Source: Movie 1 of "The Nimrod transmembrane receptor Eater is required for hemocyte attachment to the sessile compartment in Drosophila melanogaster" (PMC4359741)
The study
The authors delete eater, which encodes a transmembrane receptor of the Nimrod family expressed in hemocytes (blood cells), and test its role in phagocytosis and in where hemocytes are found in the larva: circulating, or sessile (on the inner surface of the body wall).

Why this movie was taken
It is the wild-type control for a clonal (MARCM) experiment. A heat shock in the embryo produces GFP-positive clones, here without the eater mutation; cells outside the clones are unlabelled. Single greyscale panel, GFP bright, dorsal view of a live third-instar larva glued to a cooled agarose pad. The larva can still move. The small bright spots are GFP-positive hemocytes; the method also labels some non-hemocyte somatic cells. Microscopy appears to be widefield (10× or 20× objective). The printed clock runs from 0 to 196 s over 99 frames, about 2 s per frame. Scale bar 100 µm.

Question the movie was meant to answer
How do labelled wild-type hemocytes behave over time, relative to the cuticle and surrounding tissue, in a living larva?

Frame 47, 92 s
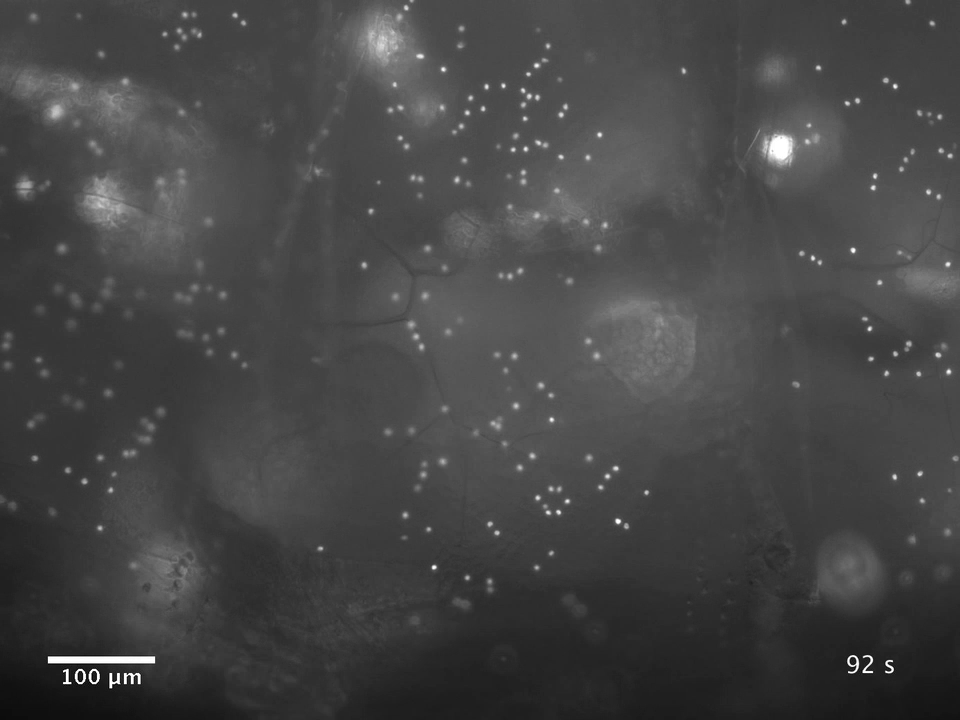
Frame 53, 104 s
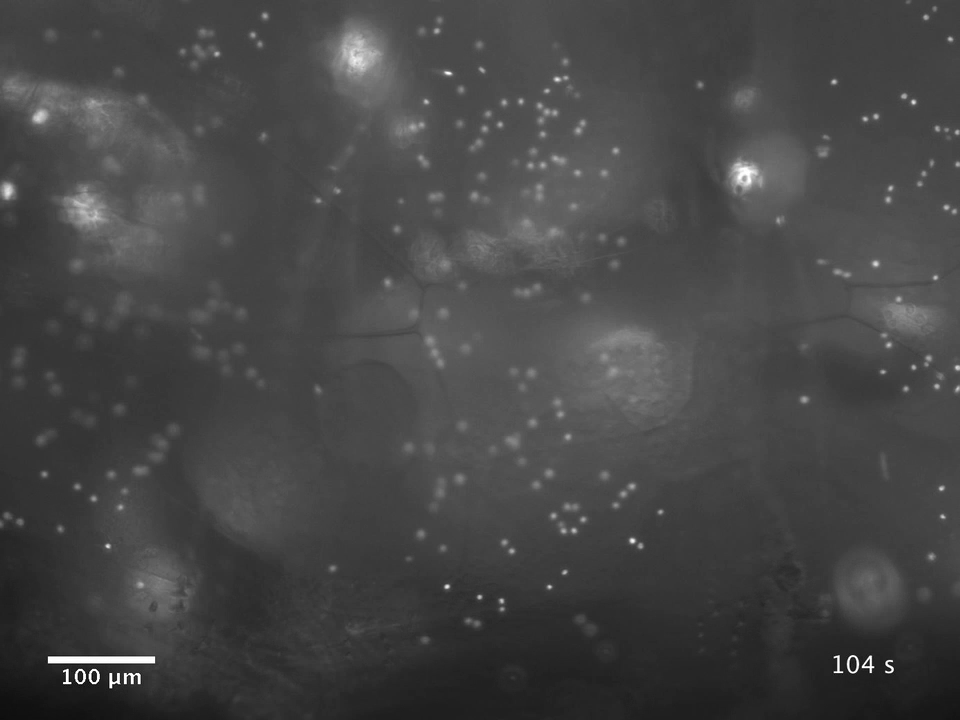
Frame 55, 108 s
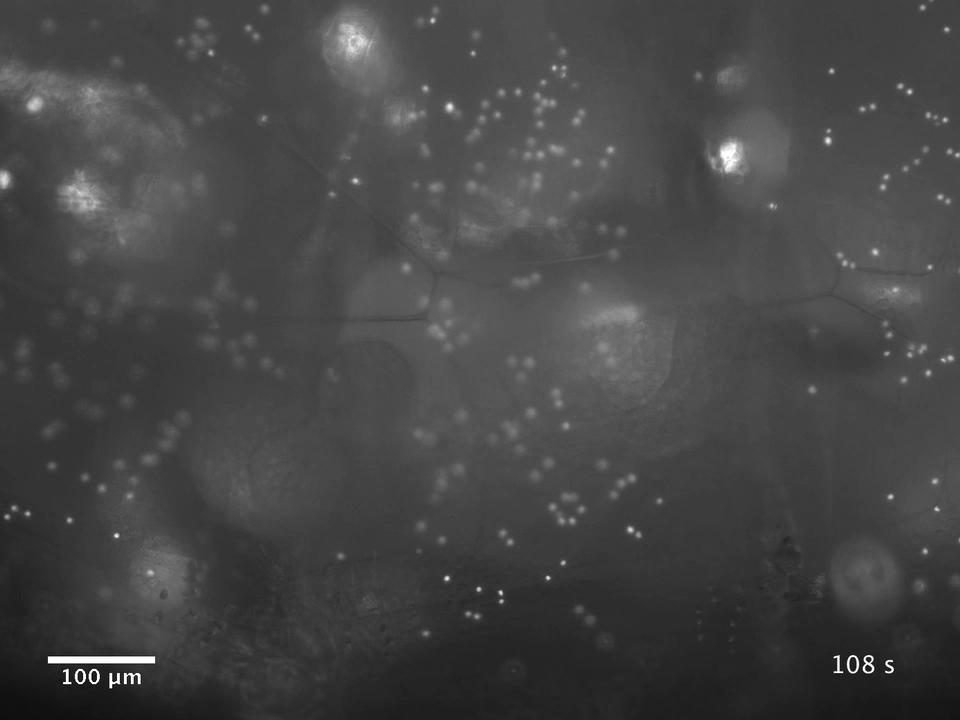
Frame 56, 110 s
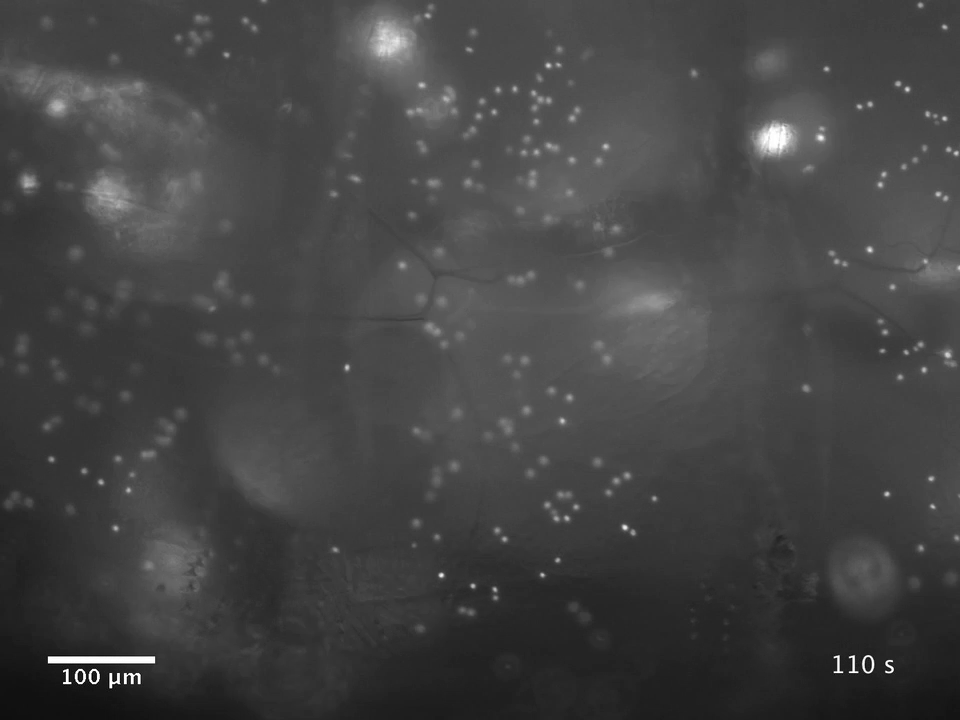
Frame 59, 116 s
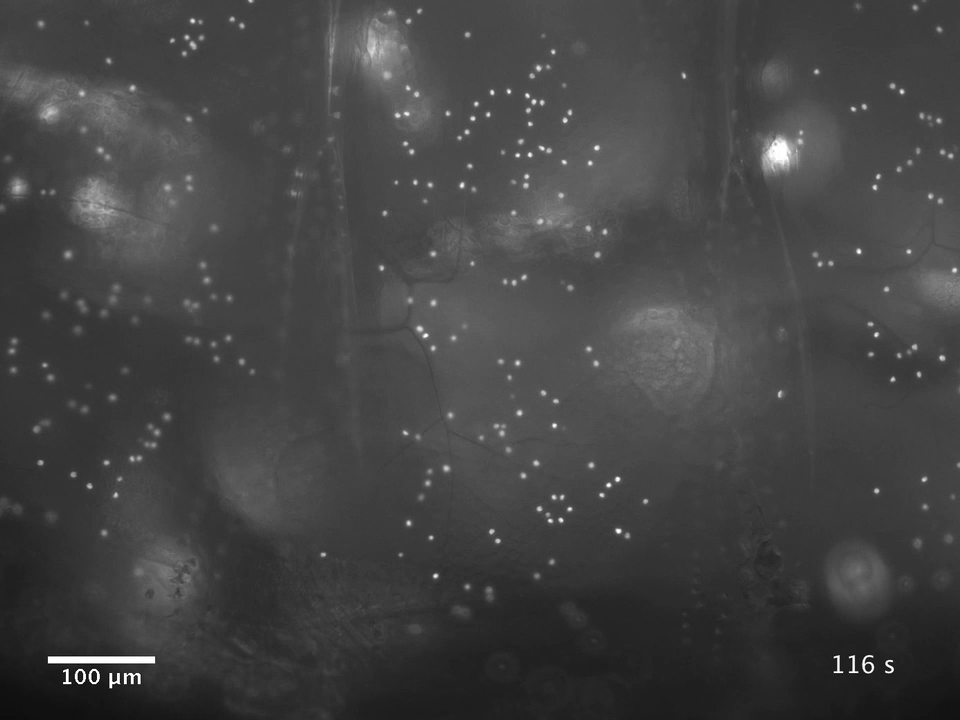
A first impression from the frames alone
A sessile hemocyte appears to let go, travel tens of micrometres, and be held again beside the same neighbours. Seen: two cells sit side by side to 86 s. A streak at 88 s leads to a round cell about 27 µm away that stays still to 98 s. It smears at 100 s, a round cell lies about 60 µm off at 102 s, and from 106 s a round cell is back beside the two old neighbours and keeps its distance to at least 138 s. Established from other work: sessile and circulating pools can exchange cells. Inference: stopping twice at stable positions, once near the starting site, suggests either a specific adhesive niche or an elastic tether that was never broken. A tether would mean this was stretching, not detachment. Identity across 2 s gaps is unproven.

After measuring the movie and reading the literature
A fly blood cell relocates and holds nearby
In one fly larva, one blood cell on the body wall comes loose, is apparently carried to and fro for about 18 seconds, and settles about 37 µm from where it began, where it then rides with the tissue for the remaining 90 seconds.

First, what is missing. This is one cell in one glued, cooled larva. Identity through its second flight cannot be proved at 2 s sampling, adhesion cannot be told from wedging, and flow was not measured. My attempt to count similar cells failed: of 17 automatic hits, three of the five I checked by eye were matching errors and two were ambiguous.

The event itself is real, but it is not a return. A labelled hemocyte sits 11 µm from a partner until 86 s. At 88 s a streak runs from its old place toward its next one while partner and neighbour stay still, so the cell itself moved. It pauses 24-30 µm from the partner until 98 s, streaks again, appears 77 µm away at 102 s, and is caught as a streak on the way back at 104 s. That streak lies 3-5 µm off the line joining the positions before and after it. From 106 s to the end at 196 s it stays 43-46 µm from the partner: four times the original gap, and 37 µm from where it began.

The two stops mean different things. In the eater1 movie, where the authors find most cells non-sessile, positions also hold when the larva is quiet (96-98% in two intervals) and are mostly lost across large contractions (20-25%, near the 11-13% chance rate). Standing still is therefore no sign of adhesion. At the first stop the cell slid and soon left. The final place passes a stronger test: tissue swept over 59 x 30 µm, yet the cell followed its neighbour with an SD of 1.2-1.6 µm, against 0.8 µm between two undisturbed neighbours, and changed focus with them. A free cell streaked past nearby in the same contraction.

The best reading is release, transport, a loose catch and a second landing that held. An unbroken elastic tether is unlikely because the cell never recoiled to its start; two other cells here do swing with contractions, so such motion can be recognised. A home niche is not supported, since it landed at a new place.

The source paper says only that the majority of wild-type cells remain stationary, and Fig. S1 leaves this area out. Exchange between patches and circulation is already stated from videos in PMC4357286, and re-adhesion within 30-45 min of imposed disturbance in PMC5537569. What remains is one example of both steps within 18 s, worth repeating at high speed with single-cell labels.

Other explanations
1. Different cell at the end (one leaves, another lands between 98 and 106 s): about 15%. The path argues against it but cannot exclude it. A release and a landing would still both occur.
2. Elastic tether never broken: about 4%. Two other cells here do swing: one, relative to a fixed cell, goes 1, 27, 17, 33, 21 µm in x over frames 44, 48, 52, 54, 58. Against for this cell: it never recoils to its start and stays 37 µm away for 90 s. Invisible threads cannot be ruled out with this label.
3. A specific home niche: about 3%. It lands neither at its start nor at its first stop.
4. Deeper cell crossing behind an unmoved one: under 2%. The original site is empty from frame 45 and the landed cell shares its neighbours' focus.
5. Wedging between epidermis and muscle rather than adhesion: a variant of the best explanation, perhaps 25% of it; untestable here.
6. Tissue stretch: rejected. A-B spacing stays about 27-30 px.

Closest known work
Nearest: PMC4357286 (Leitao and Sucena 2015; passages read). It says clusters are in dynamic relation with circulation (citing Babcock 2008, Welman 2010, Makhijani 2011) and that in their videos cells can be observed entering circulation from the patches and leaving circulation to become sessile. Same: release and landing seen live. Differs: larvae pressed still for 3 h; in the passages read no single cell is followed through both steps or a contraction.
PMC5537569 (passages read): resident hemocytes mobilised by mechanical disturbance re-adhere within 30-45 min. Differs: imposed disturbance, bulk counts.
PMC7541089 (passages read): Eater binds Multiplexin for anchoring; cites sessile cells entering and leaving circulation.
PMC4043501 (paralysed larvae) and PMC11664169 (ninjurins): no single-cell re-landing in the passages read.
PMC3215580 was not available.
Left as new: one cell seen going through both steps within 18 s, with the hold checked through a contraction.

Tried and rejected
- First candidate at (882,244): another cell, one that swings with contractions.
- Population count of re-landings: of 62 wild-type spots new between frames 44 and 60, 17 (27%) are matched at frame 95, against 13% chance and 68% for old spots; the target is among the 17. In eater1, 12-19% against 11-13%. Checking by eye speaks against the count: three of the listed spots, (864,107), (852,109) and (404,433), already stood at their places in frame 44, so they are matching errors; (206,280) lies in a crowded, defocused group and stays ambiguous, as does (474,265). So I confirm no second relocating cell and claim no rate.
- A single-cell landing test in eater1 by eye: cells scatter and streak through frames 78-86, too fast to follow.
- Brightness as proof of identity: too similar between cells.

